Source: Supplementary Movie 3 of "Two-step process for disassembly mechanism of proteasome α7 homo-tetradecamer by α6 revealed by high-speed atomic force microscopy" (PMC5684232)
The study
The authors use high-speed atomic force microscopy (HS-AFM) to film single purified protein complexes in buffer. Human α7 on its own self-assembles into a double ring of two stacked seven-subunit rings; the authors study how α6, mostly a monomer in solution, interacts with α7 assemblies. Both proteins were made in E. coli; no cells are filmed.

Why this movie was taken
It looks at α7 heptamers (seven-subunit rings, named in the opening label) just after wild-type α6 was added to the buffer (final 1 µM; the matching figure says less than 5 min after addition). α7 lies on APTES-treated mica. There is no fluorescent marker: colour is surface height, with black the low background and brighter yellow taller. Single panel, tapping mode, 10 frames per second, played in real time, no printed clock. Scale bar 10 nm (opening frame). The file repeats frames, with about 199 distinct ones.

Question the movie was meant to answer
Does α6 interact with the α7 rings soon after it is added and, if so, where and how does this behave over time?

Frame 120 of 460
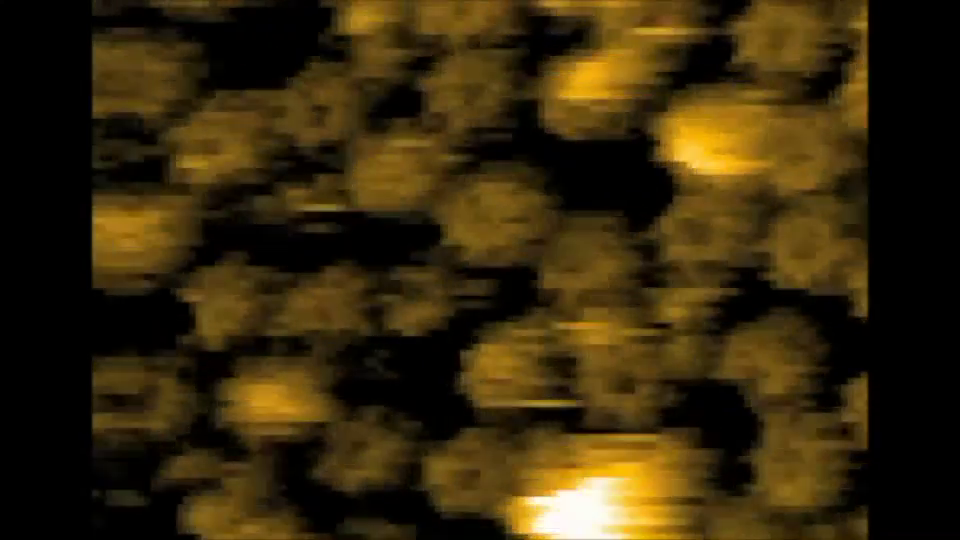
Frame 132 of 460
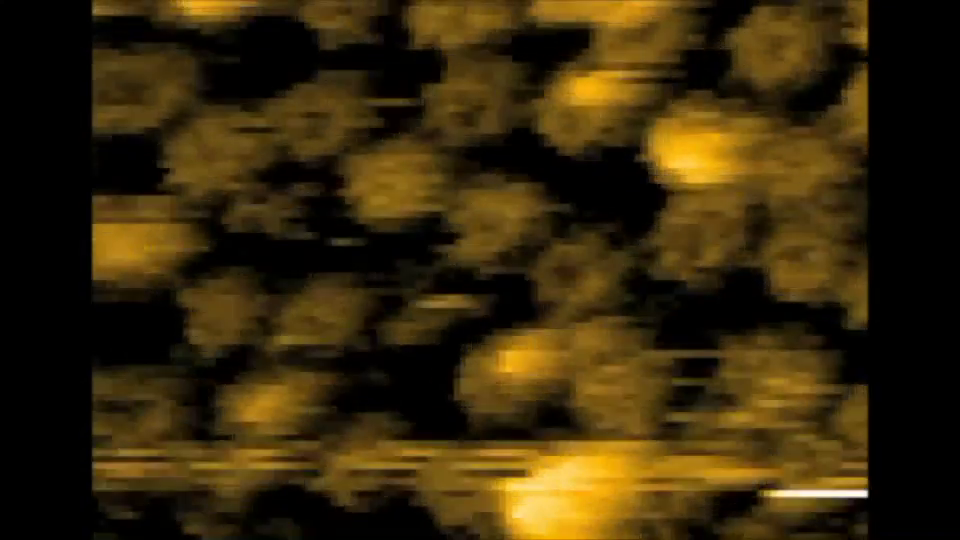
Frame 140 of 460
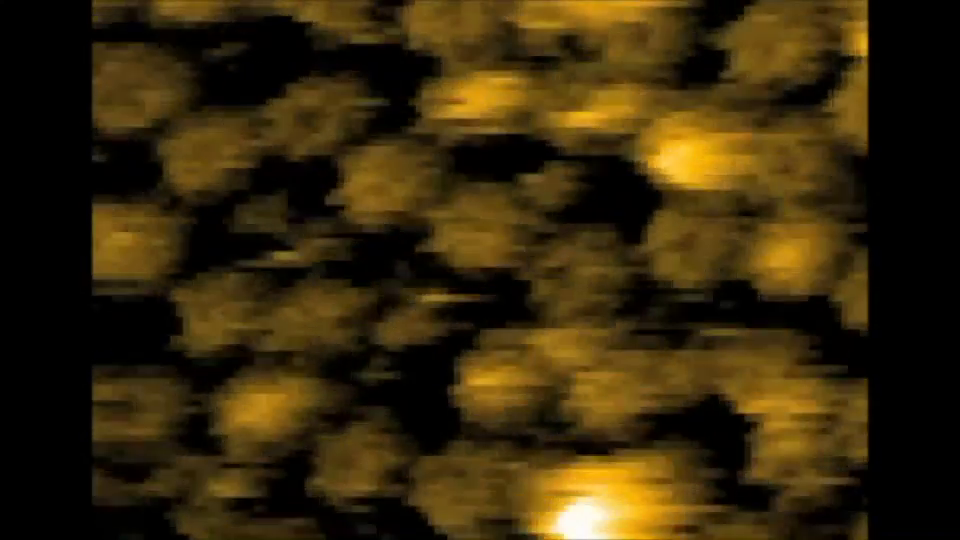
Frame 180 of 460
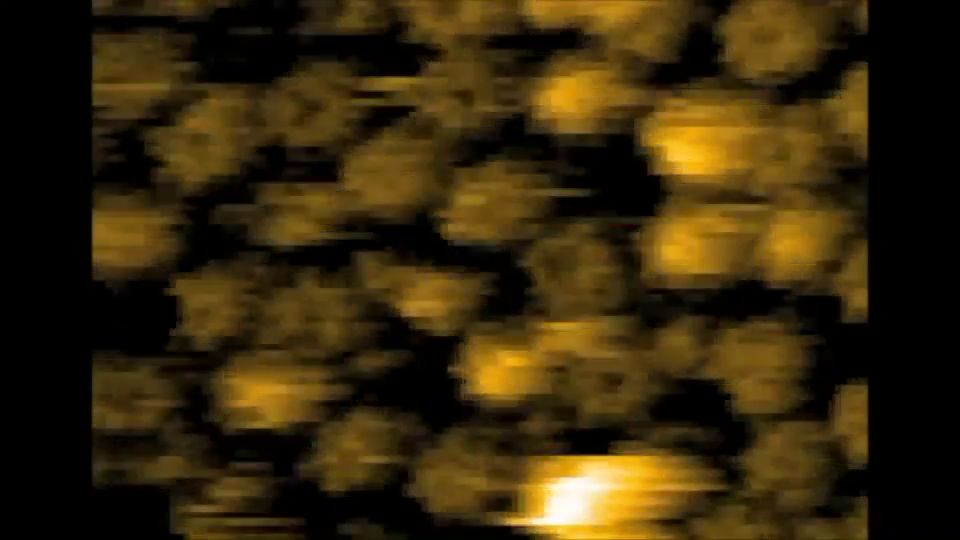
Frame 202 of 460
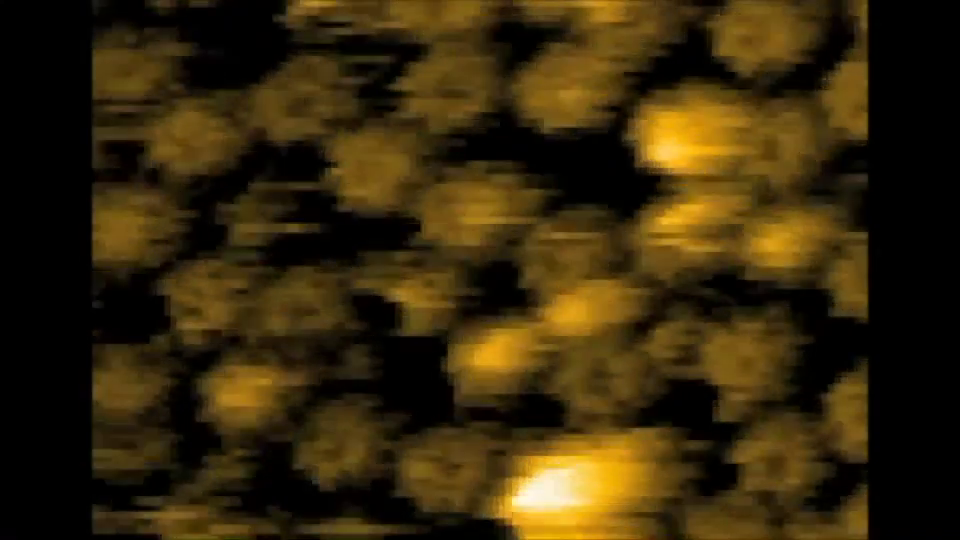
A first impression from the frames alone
Some α7 rings are capped repeatedly and for long periods while close neighbours stay almost bare. Seen: the lower-left and below-centre rings are capped for roughly 10-11 s, lose their caps, and are later capped again on the same ring. The right-hand ring is also recapped. The pair of lower-lying rings left of centre shows no tall cap in any sampled frame. The heptamer touching the below-centre ring keeps an open pore except during a disturbed episode near 381-394. Known: a homo-heptamer has two chemically different faces, and α7 can lie as a single or double ring. Inference: rings may differ lastingly in α6 affinity because of which face points up, whether they are single or double, or how they touch neighbours. The same solution of α6 would then produce hot and cold rings.

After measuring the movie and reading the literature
Some α7 rings hold α6 longer than neighbours
In one 19-second film, three of 21 protein rings carried a tall cap most of the time while most look-alike neighbours carried none, and six rings also showed a lower, hole-filled stage that the paper does not describe.

Two tests are missing: an α7-only film at 10 fps, to show whether pores fill without α6, and a longer recording, to show whether ring differences last.

The observation holds. Over 18.7 s and 21 rings, the lower-left, below-centre and right-hand rings are tall for 72, 78 and 63% of the time, with first visits of 11.5, 10.5 and 7.3 s and later visits on the same rings. The low pair holds no cap beyond one scan and the open neighbour is tall for 1%. Eight of 21 rings have any tall visit of at least 0.5 s.

Uneven occupancy is likely but not proved. Giving every ring one rate and one dwell pool reproduces the spread rarely (p about 0.005), but treating cut visits properly gives 0.026, or 0.051 with exponential dwells. About ten unvisited rings are expected by chance; 13 were seen.

The reader's causes mostly fail. Lower-left and right-hand rings are open-pored before capping, like cold rings, and bare lower-left has the cold rings' rim height; Fig. 1h puts a double ring at twice the height. Below-centre never opens, so its face is unknown. A correlation of uncapped height with occupancy (rho 0.62) runs the other way, but uncapped time mixes two levels. Neighbour contact is untested.

Those levels were missed. In 6 of 21 rings the centre steps clearly between an open pore and a filled, slightly raised level lasting seconds; six other rings separate poorly and nine lack one level. Of 11 tall visits with a readable end, seven drop to filled, three stay higher and one, doubtful, opens. Several were filled beforehand, so the clean sequence open, tall, filled is 3 of 3. Other rings stay put in the same scans. Movie 2 shows three levels in one ring and Movie 4 in one or two.

That filled means α6 seated in the pore is inference. Some α7-only rings in Fig. 1h also have faint pores, and averaging of rapid visits or tip compression would look similar. Tip influence is plausible: two caps went within two scans, and scanning can strip bound protein.

The paper arrows several of these caps but pools all rings into one 0.22 s exponential and one bound height, which 7-11 s visits do not fit. I found no ring-by-ring analysis or intermediate level in print. Re-analysing the authors' 100 s recordings per ring would decide.

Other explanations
1. Different face up, 0.1 for lower-left and right-hand: both show an open pore before capping, like cold open-pored rings. Below-centre never opens, so it is untested; always-filled I and J could be closed face up.
2. Double versus single ring, 0.05. Fig. 1h gives about 9 against 4.5 nm; bare lower-left (rim 187-189) matches the cold neighbour (185) and pair (about 180). Counter-measure: uncapped height does correlate with occupancy (rho 0.62, p=0.003), but uncapped time includes the filled level, so it is not independent.
3. Neighbour contact or local adsorption, 0.2: not tested; the cold pair is close-packed and blurred.
4. Chance under one shared rate with broad dwells, 0.3: p 0.026-0.051 in the stricter tests.
5. Tip effects or shared delivery, 0.35 for timing: lower-left and below-centre lose caps within 1-2 scans of each other (340-342), and several caps begin at 112-114. Does not by itself explain which rings are recapped.
6. Filled level without seated α6 (rapid binding averaged by the scan, tip-compressed α6, an α7 pore change, or a poorly resolved pore as in Fig. 1h), 0.6 together.

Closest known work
PMC5684232 (source, opened): nearest. Same movie and repeated binding; pools rings and describes one bound height of about 2.5 nm. Left as new: uneven ring-by-ring occupancy and the intermediate level.
PMC4677347 (opened at passages): 1:7 α6-α7 complex by mass spectrometry, α6 position uncertain; no single-ring kinetics.
PMC6539845 (opened at passages): α4 or α6 in the α7 single-ring cavity, 1:7, and 1:14 complexes; no dwell or height states.
PMC8123668 (opened at passages): α7 double-ring fluctuation by cryo-EM; not α6 visits.
PMC7496922 (opened at passages): the HS-AFM tip strips streptavidin from biotin sites; general warning, different system.
Searches covered titles and abstracts of open papers only.

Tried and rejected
My earlier statement that five rings all fell from tall to filled as a new state was too broad: B was filled beforehand and M had a shallow pore, so the clean count is three. My earlier claim that any filled ring implies a departure from the open ring is narrowed by Fig. 1h. Centroid tracking slid off the open neighbour and ring P; both redone at fixed positions. P's tall visit may be an adjacent object; dropping P, or L and M, leaves the first test's result. The first shared-rate test treated cut visits as complete; corrected in a check. Tall entry from open (5 in 188 ring-s) versus filled (8 in 144) is too sparse for a preference. Single-scan spikes not used (scan streaks). Heights not compared across movies because display scales differ.

